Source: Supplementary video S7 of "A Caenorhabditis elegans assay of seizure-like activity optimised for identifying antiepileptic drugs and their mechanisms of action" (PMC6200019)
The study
The authors put young adult nematodes in liquid droplets containing the convulsant pentylenetetrazol (PTZ), with or without the antiepileptic drug ethosuximide, and score their movements. They use mutants to ask whether a T-type calcium channel matters to the drug's action.

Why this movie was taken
If S7, the worm is an unc-49; cca-1 double mutant (lacking a GABA-A receptor and the T-type calcium channel CCA-1) in PTZ, probably with succinimide, a control compound chemically similar to ethosuximide. It could instead be a neighbouring video, such as the cca-1 single mutant in PTZ, or an ethosuximide-treated worm. Single-panel transmitted-light view on a stereo microscope, no fluorescent marker. Standard PTZ exposure is 7 mg/ml for 15 min, with scoring over 30 s. No clock or scale bar is visible in the two frames supplied.

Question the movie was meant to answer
How does this worm move in the solution, which parts of the body move, and are there any convulsions?

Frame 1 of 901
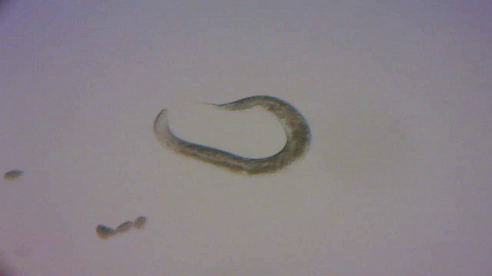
This is a single adult C. elegans hermaphrodite, whose swimming depends on alternating contraction of the dorsal and ventral body-wall muscles. Cholinergic motor neurons excite the muscle on one side and also drive GABA neurons, which relax the opposite side through the UNC-49 GABA-A receptor. PTZ is thought to block such receptors, and in earlier work it provoked repetitive head convulsions in unc-49 mutants. If this is the unc-49; cca-1 double mutant, the worm lacks that inhibition and also CCA-1, a T-type calcium channel that opens near resting voltage and can boost excitability. The experiment would then ask whether convulsions still occur without the channel ethosuximide is proposed to target.

At this moment the worm holds a deep C-shaped bend, sharpest behind mid-body, with the head curled toward the same side. Muscle on the inner side is therefore probably shortened, as in a swimming stroke, although a held contraction or a limp body would look alike in one frame. The head is the blunt, clear end; the tail tapers to a fine whip, and granule-filled intestine darkens the trunk between them. The body is not uniformly shortened. The four oval bodies nearby are probably laid eggs. Whether the head or trunk convulses cannot yet be judged.

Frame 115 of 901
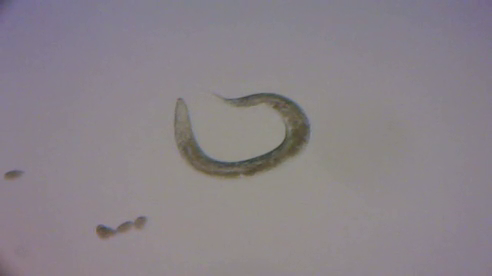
The worm is actively bending its head and anterior trunk but not swimming: the deep bend behind mid-body stays nearly unchanged. The anterior end first swings inward until the nose meets or nearly meets the tail tip, then the head swings slowly back out and straightens. Meanwhile the anterior trunk, almost straight at the start, becomes curved, so the bend has shifted from the neck into the trunk, then stopped short of the posterior body.

On top of this slow stroke the head and neck shorten and lengthen again about seven times, roughly every half second if the 901 frames span the 30 s scoring period, each time by about 2–3% of body length. Muscle on both sides of the head probably contracts together, since bending alone would not shorten it. In other work PTZ gives GABA-deficient worms repetitive anterior, head-bobbing convulsions (PMC7443343), so these pulses may be mild ones, although exploratory head movement is not excluded.

The worm is not wholly paralysed. The persistent posterior bend weakens my swimming-stroke reading: without UNC-49 waves may stall, but a weakly driven posterior would look similar. The whole slow stroke took about 4 s, against roughly two cycles per second in normal swimming.

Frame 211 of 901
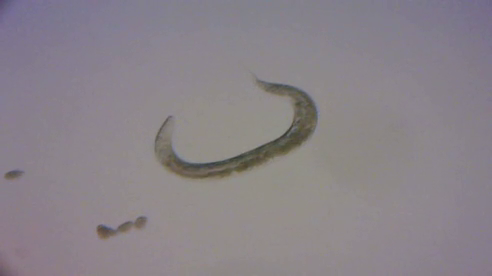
The worm makes another slow head stroke, again toward the same side. The head and anterior trunk first swing outward and straighten, pause, then the head curls back in with a sharp bend just behind the neck while mid-body straightens. The muscle on the inner side of the neck has therefore probably relaxed and contracted again. The outward swing never becomes a clear bend to the opposite side, so the normal dorsal-ventral alternation looks weak or biased here. Faulty cross-inhibition could explain this, but so could generally reduced motor drive.

The posterior bend opens modestly, and the tail moves away from the head. This tempers my idea of a stalled wave: the posterior is not rigidly locked, although active relaxation and passive recoil cannot be told apart.

At the assumed frame rate, this takes about 3 s, with the return faster than the outward swing. The brief head shortenings continue under the slow stroke, at least four of them, so they are a repeated behaviour rather than isolated twitches. The trunk behind them shows no matching contraction.

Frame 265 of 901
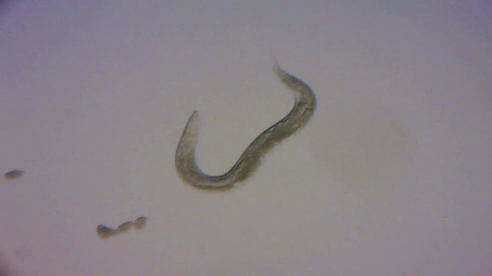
The worm now sends a bend backward along its body, slowly. The head first curls further inward, then straightens as the bend deepens behind it in the anterior trunk. At the same time mid-body changes from nearly straight to gently curved the opposite way, while the posterior bend tightens over a shorter length nearer the tail and the tail swings outward. The body thus passes from a C to a shallow S.

The mid-body counter-bend suggests muscle on the other side is contracting too, which corrects my reading of one-sided bending and weakens the stalled-wave idea. Some of this curve could be passive, pushed by the bends on either side. In other work, worms lacking GABA transmission still undulate but cannot do so fast (PMC7986531), which would fit, though so would a general loss of motor drive.

At the assumed rate this took just under 2 s. In that time the head curls in and eases out, shortening slightly, about three times, a continuation of the half-second rhythm. The repetition and shortening make mild head-bobbing convulsions a likely reading.

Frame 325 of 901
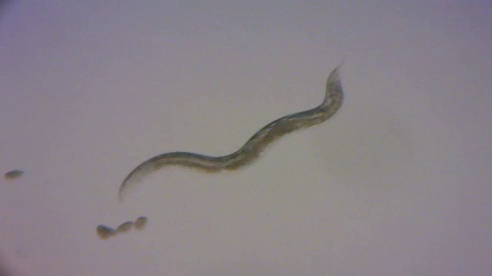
The worm now bends its head clearly to the other side for the first time, so muscles on both sides of the head and neck can apparently take turns. The head straightens, hesitates, then sweeps through the midline until the neck arches the opposite way. Meanwhile the earlier anterior bend opens and sits slightly further back, near mid-body, while the tail bend moderates and swings outward. This corrects my earlier suggestion that the head was biased to one side: the alternation is slow rather than absent.

The body now carries several alternating bends, more like a crawling wave than the C-shapes of normal swimming. Motor circuits can therefore still coordinate opposing bends along the body. Poor cross-inhibition might slow the switch between sides, but weak excitation could do the same.

At the assumed rate, this half-cycle took about 2 s. The worm mostly unfolds, with little net travel. The sweep advances in steps, and the head briefly shortens about twice during it, so the jolts persist but are harder to separate from the large stroke.

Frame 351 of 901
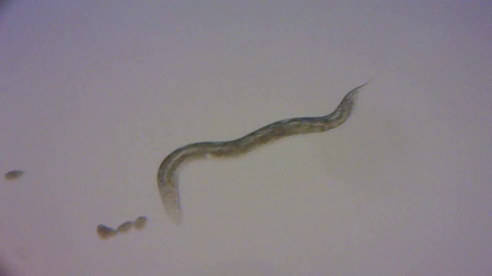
The worm carries through the head bend it began in the last interval: muscle on the new inner side of the neck is probably still shortening, so a shallow arch becomes a nearly right-angled bend just behind the head. The swing is one-way. At the assumed rate it took about 0.9 s, long enough for more than one full cycle in a normal swimmer. On the way the nose reaches the end of the egg cluster, which does not move, and swings on past it; while they overlap, small shortenings of the head cannot be judged. The pale notch lies about two-fifths of the way from the nose, somewhat forward for a vulva, so I cannot call the stroke ventral.

The bend deepens largely in place, while the older opposing bend at mid-body and the bend near the tail both flatten, with the tail tip swinging outward. The posterior bends thus fade rather than travel on at full depth, which suggests stronger drive in front than behind, although muscles between strokes would look similar. The opposite side of the neck can evidently still lengthen, so if UNC-49 is missing, its relaxation does not strictly need that receptor.

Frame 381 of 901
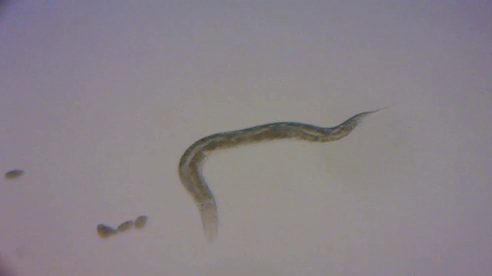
The worm now starts the opposite head stroke while passing the previous bend backward, so its neck muscles are alternating and a wave is travelling through the anterior body. The head curls slightly further in, then reverses, and the neck arches weakly the other way. Behind it the deep bend moves into the anterior trunk, closing on the pale notch, which hardly shifts. This weakens my view that the bend simply deepened in place.

Farther back, the shallow mid-body counter-bend disappears instead of reaching the tail, leaving one broad arch, and the tail bend flattens. Posterior muscle is probably weakly driven, or opposing contractions may be cancelling because cross-inhibition is poor. The wave therefore yields almost no thrust.

At the assumed rate this took 1 s. The slow reversal itself is smooth, but the head also shortens briefly once near its end, about when the stroke changes side. One pulse alone would mean little; it resembles the repeated ones earlier.

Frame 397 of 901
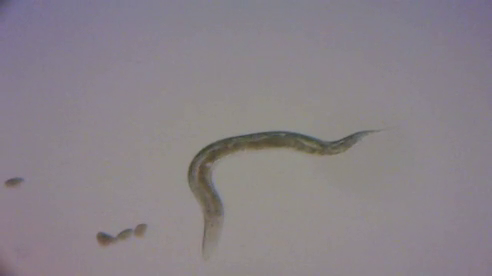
The worm continues its new head stroke: the neck's weak opposite arch becomes clearer, giving the front half a gentle S. Muscle on the newly inner side of the neck is probably shortening while muscle behind it holds the older bend. Most of the nose's sideways swing comes early, then slows, with the curve just behind the head.

Behind it, the older bend now centres close to the pale notch, and the mid-body, nearly straight at first, curves more evenly. This supports slow backward spread of the wave, so contraction is probably recruited behind the front third too. The tail swings toward the head's side as its bend flattens, through weak muscle activity or passive recoil.

Measured against the eggs, because the whole field shifts, the head advances only slightly. At the assumed rate this took about 0.5 s, roughly one normal swimming cycle, yet the worm makes only part of a stroke. The front end shortens once and lengthens again in that time, so the fast pulses keep going while the bending stroke stays slow.

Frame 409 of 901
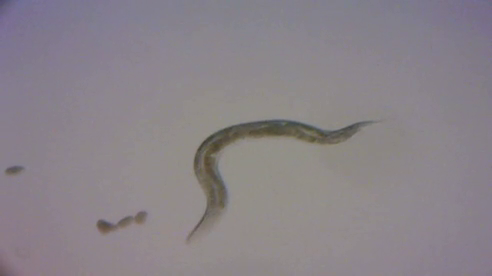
The worm deepens its head stroke, so muscle on the newly inner side of the neck is probably still shortening. The head goes from nearly in line with the anterior trunk to a clear angle, about 30° further round, turning the gentle front-half S into a pronounced one. The stroke is uneven: the nose moves little at first, then swings faster.

The bend is sharpest where the clear head meets the dark intestine, roughly at the back of the pharynx. The trunk arch beside the pale notch persists and the tail changes little, so motor drive is renewed mainly in the head and neck while the older contraction is held, or relaxes slowly, behind.

Such hesitation could reflect opposing muscle being slow to relax without UNC-49, or weak excitation. A third cause also fits: the head shortens by about 2% of body length in the first half of the interval and lengthens partly again before the end, so contraction on both sides together may interrupt the swing. At the assumed rate all this took about 0.4 s. The swing does not rebound, but the shortening matches the repeated head pulses.

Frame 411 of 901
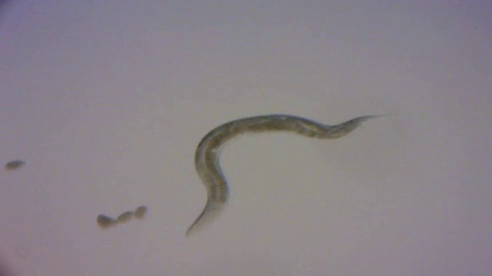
The worm holds its posture over this interval, with neck muscle probably still shortened on the inner side and trunk muscle holding the older, opposite bend. Once the shift of the whole field is allowed for using the eggs, the head angle, the arch beside the pale notch and the tail bend are all almost unchanged. Any nose movement is too small to count as a stroke.

At the assumed rate only about 0.07 s has passed, but a normal swimmer would complete roughly an eighth of a cycle in that time and visibly change shape. The faster phase of the head swing therefore does not continue here. This fits the slow, hesitant rhythm seen so far, but it cannot show whether the muscle is actively held contracted, is relaxing slowly, or is between motor commands. There is no twitch or rebound of the head, although so short a sample says little about convulsions overall.

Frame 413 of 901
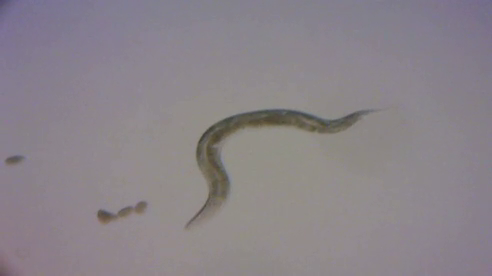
The worm essentially holds its S-shaped posture for a second short interval, with neck and trunk bends still opposed. Measured against the eggs, which shift with the whole field, the trunk arch beside the pale notch and the tail bend are unchanged. The nose may have moved about 1% of body length or less in the direction of the ongoing stroke, with the neck bowing out very slightly. That would fit inner neck muscle still shortening slowly, but it is close to the limit of what can be measured.

At the assumed rate, the last two intervals total about 0.13 s, in which a normal swimmer would complete roughly a quarter of a cycle. The slow phase has therefore persisted, though opposing muscle that relaxes slowly and weak motor drive remain equally possible explanations. Over these two intervals the distance from nose to trunk falls by a little under 1% of body length, so the pause may be the contracted moment of another brief head pulse rather than rest; a change this small is uncertain on its own.

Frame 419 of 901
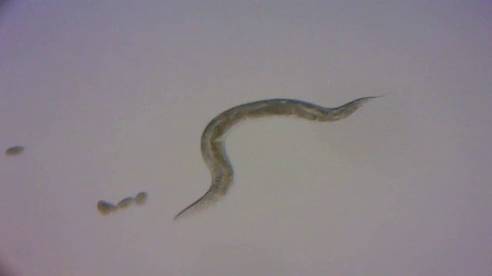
The worm resumes its hesitant head stroke as its head lengthens again: muscle on the inner side of the neck probably shortens further, while the trunk still holds the opposite bend. Relative to the eggs, the nose swings about 4% of a body length in the same direction as before and the head turns by about 15°, so the front half forms a stronger S. The neck bows slightly outward and the region around the pale notch shifts a little, as if pushed against the fluid by the head, or beginning to pass the bend back.

At the assumed rate this took 0.2 s, with most of the swing in about a tenth of a second, followed by near-stillness. Over the same moment the front end lengthens by nearly 3% of body length. The step is therefore probably at least partly the release of a short contraction of both sides of the head, which lets the one-sided bend go forward. A burst of drive on the inner side could act with it. Pause, jump and pause would then be one pulse of the head rhythm, and fit a mild head bob better than a simple slow stroke.

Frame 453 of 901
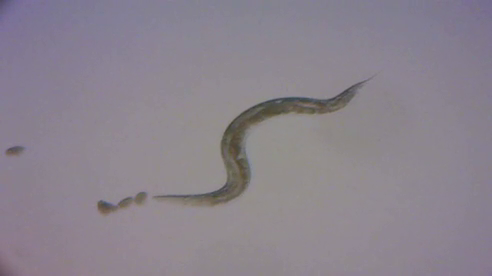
The worm both continues its head stroke and passes the bend backward, so contraction on the newly inner side is probably being recruited from the neck into the anterior trunk. The head swings until it lies almost at a right angle to the trunk behind it, while the deepest part of that bend leaves the head-trunk junction. The pale notch, previously on the inner side of the older arch, now lies near the crossover between the two bends. Muscle beside it has therefore probably lengthened, by relaxation or by being stretched by neighbouring bends.

The older arch shifts back and opens slightly. The tail rotates outward with its own bend still present, so three alternating bends coexist and coordination is slow rather than lost. Relative to the eggs, which stay put, the worm mainly reshapes, with little net travel.

At the assumed rate this took about 1.1 s, roughly two normal swimming cycles. During it the nose pulls back and pushes out again along the line of the head three times, about every half second. The head thickens slightly as it shortens, while the trunk behind the neck keeps its length, so opposing muscles of the front end probably contract together. Such repeated pulses fit mild head-bobbing convulsions.

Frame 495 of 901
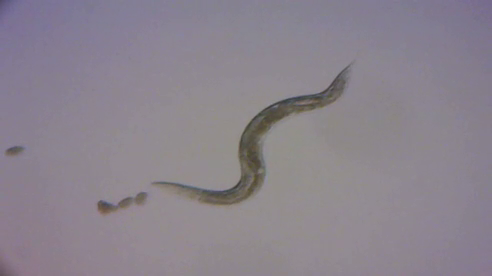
The worm continues to pass its front bend backward while the head swings further inward, so muscle contraction on the inner side is probably spreading from the neck into the anterior trunk. The deepest part of this bend moves closer to the pale notch, which now lies on its outer side, so muscle beside the notch has probably lengthened further. The nose also swings inward by about 5% of body length.

Behind it, the older arch opens slightly and the bend near the tail sharpens as the tail swings steadily outward. The wave thus does not simply fade toward the rear: posterior muscle may be contracting, although fluid drag or recoil could contribute.

At the assumed rate this took 1.4 s, nearly three normal swimming cycles. The worm mostly reshapes, with little advance of the nose past the eggs. The slow coordination fits poor cross-inhibition or weak drive. The head shortens and lengthens three more times, so the fast pulses run on through a period of slow, smooth bending and seem to be a separate activity.

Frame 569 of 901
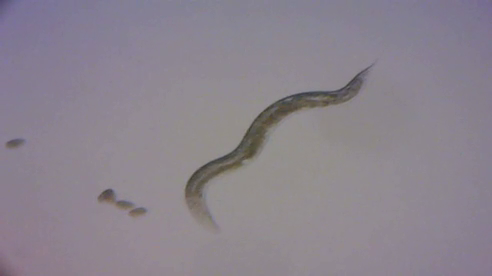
The worm makes a full opposite head stroke, so motor drive has switched to the other side of the neck, while the previous bend passes backward. The nose moves in slightly, then sweeps out through a nearly straight posture and curls into a deep hook on the notch side. The older front bend shifts closer to the notch and becomes shallow. The trunk arch behind opens while the tail bend persists, so the wave continues weakly.

At the assumed rate this took about 2.5 s, but the curl deepens most in roughly 0.4 s, showing that the neck can still bend briskly. The nose meets the egg cluster, which pivots, so the quick curl could reflect release from this obstacle or a nose-touch response. The cluster is no longer a reliable position reference, but the lone egg suggests little travel.

The last comparable notch-side head bend was about 6–7 s ago, a cycle more than tenfold slower than normal swimming. Slow alternation still fits poor cross-inhibition or weak drive. Brief head shortenings continue early in the sweep, at least two, but cannot be separated from the contact and the quick curl after that.

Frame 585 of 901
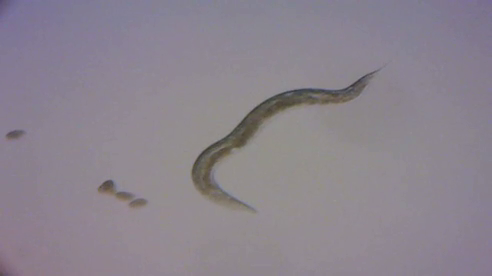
The worm continues its notch-side head stroke and passes the bend backward, so contraction on the inner side is probably spreading from neck into anterior trunk muscle. The head rotates inward by nearly 40°, and the deepest curve shifts from the head-trunk junction into the intestine-filled trunk, while the head in front straightens. The curve on the opposite side beside the notch becomes slightly shallower, and the tail swings outward as its bend opens, by weak muscle activity or passively.

At the assumed rate this took about 0.5 s. The nose travels some 14% of body length relative to the eggs, nearly half of it in the first 0.1 s, then slows. The brisk phase thus continues with the nose well clear of the eggs, which weakens simple release from an obstacle; a touch response remains possible. Neck muscle can evidently bend quickly, so the slow rhythm may reflect delayed switching between sides more than weak contraction. No separate head shortening stands out in this half second, though the fast swing could hide one.

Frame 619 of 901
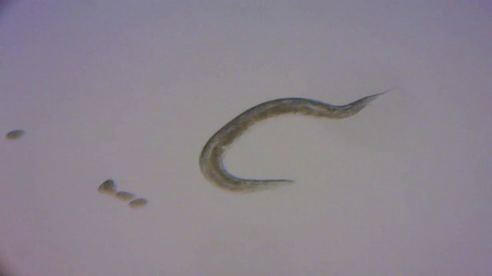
The worm passes its notch-side bend backward out of the neck, so contraction on that inner side is probably being recruited into trunk muscle. The pale notch, which lay at the rear edge of this bend, ends within it. The small opposite curve beside the notch flattens and vanishes instead of travelling on, so the front bend merges with the mid-body arch into one broad C. The opposing muscle has therefore relaxed or been overpowered, as when the mid-body counter-bend was lost earlier. The tail bend opens modestly, through weak muscle activity or recoil.

At the assumed rate this took 1.1 s. The nose swings in quickly, pauses, curls further in over about 0.2 s, then eases back and holds. The front end shortens twice in this time, once near the start and once with that curl, about 0.6 s apart. The pulses have therefore resumed with the head well clear of the eggs, and fit the earlier head-bobbing pattern better than an isolated hesitation. Measured against the eggs, the worm travels little.

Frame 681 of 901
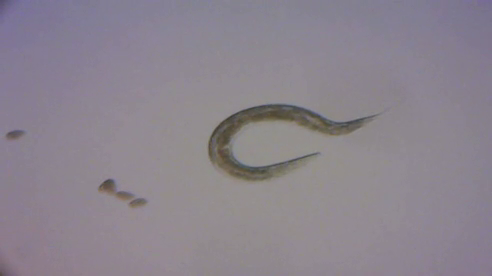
The worm tightens its broad C over about 2 s at the assumed rate: the notch-side bend passes farther back, so muscle contraction on the inner side is probably now strongest beside the notch and spreading into mid-body. The notch comes to lie near the deepest part of the bend and the mid-body arch rounds, while the head straightens in front. The tail swings toward the head with its opposite bend only slightly deeper, so the deepening arch probably rotates it rather than tail muscle acting.

The head advances inward in two visible steps: its tip curls in, partly straightens, then curls and straightens again about 1 s later. Around these, the front end shortens and lengthens five times, roughly every 0.4 s, and only some pulses carry a clear sideways curl. This regular series is probably mild head-bobbing convulsion, with contraction sometimes stronger on the notch side; exploratory head movement alone would bend the head without shortening it.

No opposite head stroke begins, which fits delayed switching between sides, although weak drive would also fit. The shortening stays in the head and neck rather than the whole body, and the worm travels little.

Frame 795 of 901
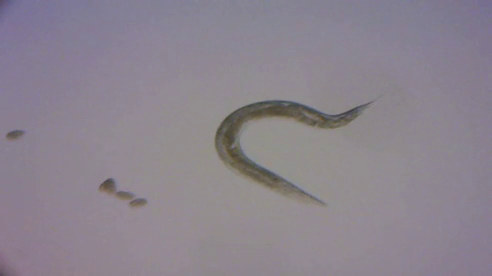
The worm now releases the front of its broad C. Muscle on the notch side of the neck and anterior trunk probably relaxes, while muscle beside and just behind the notch stays shortened. The head sweeps out by roughly 45°, fastest in the middle of the interval, before almost stopping. Everything in front of the notch ends nearly straight, with no clear opposite bend yet, so weak drive to the other side, slow relaxation or passive recoil could each have opened it.

The head shortens and lengthens about six times in these 3.8 s, so the probable head bobs go on while the slow bend unwinds. The strongest comes about 0.6 s in: the head pulls back and swings outward, its tip hooks inward, and in the same quarter second the tail tip flicks outward. The tail bend stays sharper for about a second, then eases. This is the only clear quick movement at both ends together. It may be a convulsive pulse reaching the tail, but a defecation step, which in other work also contracts body muscle (PMC4657007), could look alike.

The deep bend beside and behind the notch persists, so the wave moves back mainly by losing its front edge. The worm travels little past the eggs. Delayed switching still fits, as does weak drive.

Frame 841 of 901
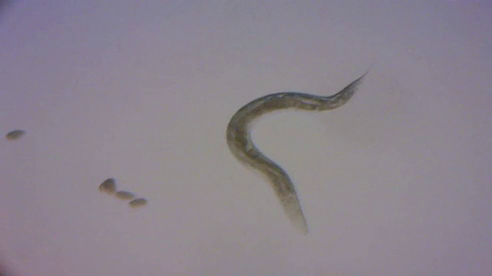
The worm has switched muscle drive to the other side of its front end. The anterior trunk, nearly straight before, arches away from the notch side as the head rotates outward by roughly 40°, giving the body alternating bends again. Passive recoil alone would only straighten it, so muscle on the new inner side is probably contracting, which makes recoil a less likely full explanation of the earlier opening.

At the assumed rate this took 1.5 s, slow for about the first 0.5 s and then fairly steady, without reversal of the swing. The last strong head bend to this side was about 11–12 s ago, so the rhythm varies and can be slower than the earlier 6–7 s cycle. Delayed switching fits, but weak drive remains possible. Three brief head shortenings run through the swing at the usual half-second spacing, so the change of side does not stop them.

Behind it, the arch beside the notch persists but opens slightly. The tail swings outward with its bend little changed, so rotation by the trunk could explain this. The notch region shifts modestly away from the eggs, probably reshaping more than propulsion.

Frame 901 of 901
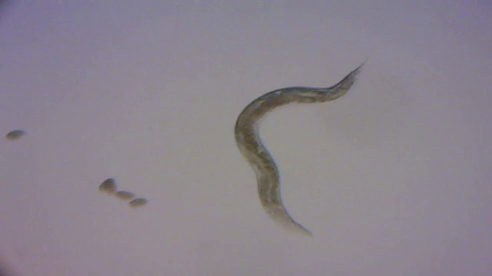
The worm switches head drive back toward the notch side while passing its new opposite bend backward, so neck muscles alternate again and contraction is probably being recruited into the anterior trunk. The head first straightens slightly outward, then turns in, mostly in the last 0.7 s of about 2 s at the assumed rate. Behind it, the opposite bend deepens and moves toward the notch, leaving a clear front-half S. The notch-side arch opens slightly; the tail bend hardly changes. The nose ends almost where it began, because the trunk's outward rotation offsets the head's curl. Its small excursions include three brief shortenings, two of them with a quick inward curl of the tip.

This reversal followed within a few seconds, so delayed switching is intermittent, not a constant limit. Overall, the movie shows slow, irregular undulation with little travel, overlaid by small head shortenings about every half second, probably mild head-bobbing convulsions. If the worm lacks CCA-1, that channel is not needed for them; if it received ethosuximide, the drug did not abolish them. Without confirmed genotype, drug and matched controls, neither can be concluded.

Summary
The worm moves by contracting body-wall muscle on alternate sides, driven by cholinergic motor neurons; GABA acting through UNC-49 normally relaxes the opposing side. Times assume that 901 frames span about 30 s.

At 0–4 s it holds a deep C, bending mainly the head and anterior trunk. By about 9 s a slow bend passes backward. At 11–12 s the head bends clearly to the other side, forming an S. Further slow strokes follow to 19.5 s, including a brisk neck curl after the nose pushes the eggs (about 18–19 s). From 20 to 26 s the worm holds a broad C, then alternates again by 30 s.

Through almost all of this the head and neck also shorten and lengthen about every half second, by roughly 2–3% of body length. At about 23.3 s one strong pulse comes with a quick flick of the tail tip.

Slow bends pass backward but often flatten before the tail, so the worm travels little. Alternation survives but is slow and irregular. If this is unc-49; cca-1, it persists without either protein. Poor cross-inhibition, weak drive and drug effects all remain possible causes.

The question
The movie largely answers it. The worm makes slow, irregular undulations led by the head and neck, with one strong head cycle taking about 6–7 s, against roughly two cycles per second in normal swimming. Head, neck and trunk all bend (frames 351, 413, 585, 901); the tail moves too, but perhaps largely passively. It is not paralysed.

It probably does convulse, mildly. About 45–50 brief shortenings occur in 30 s, at 1.7–1.8 per second. They are confined to the front third and the head thickens as it shortens, so both sides probably contract together. This resembles the head bobs scored in other PTZ work (PMC11296113, PMC7443343). Another slow worm from this study, filmed the same way but of unknown treatment, shows only about a fifth of this rhythm. The movements are small and easily missed between widely spaced frames, and an observer might not score each one. Whole-body convulsion is not seen. With genotype and drug unconfirmed, the movie cannot show whether CCA-1 matters.

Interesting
1. Fast head shortening and slow bending run together: the pulses stay near two per second while the bending cycle takes several seconds. Two circuits may set them, or one rhythm may fail to alternate sides in the head. The rhythm is fairly sure; its cause is a guess. Image calcium in head muscle on both sides, with and without PTZ, in wild type and unc-49 mutants.

2. The tail bend faces the same side throughout, while the neck alternates. Posterior muscle may be weakly or one-sidedly driven, or the tail may be passively bent. The bias is sure for this worm; its cause is not. Image posterior muscle calcium on both sides, with untreated and wild-type controls.

3. The worm often carries two or three opposing bends, resembling crawling more than swimming's C-shapes. It may be in a crawl-like motor state, or surface contact or slow drive may shape the wave. The shape is clear; the state is a guess. Vary droplet depth and viscosity, and compare dopamine and serotonin mutants with and without PTZ.

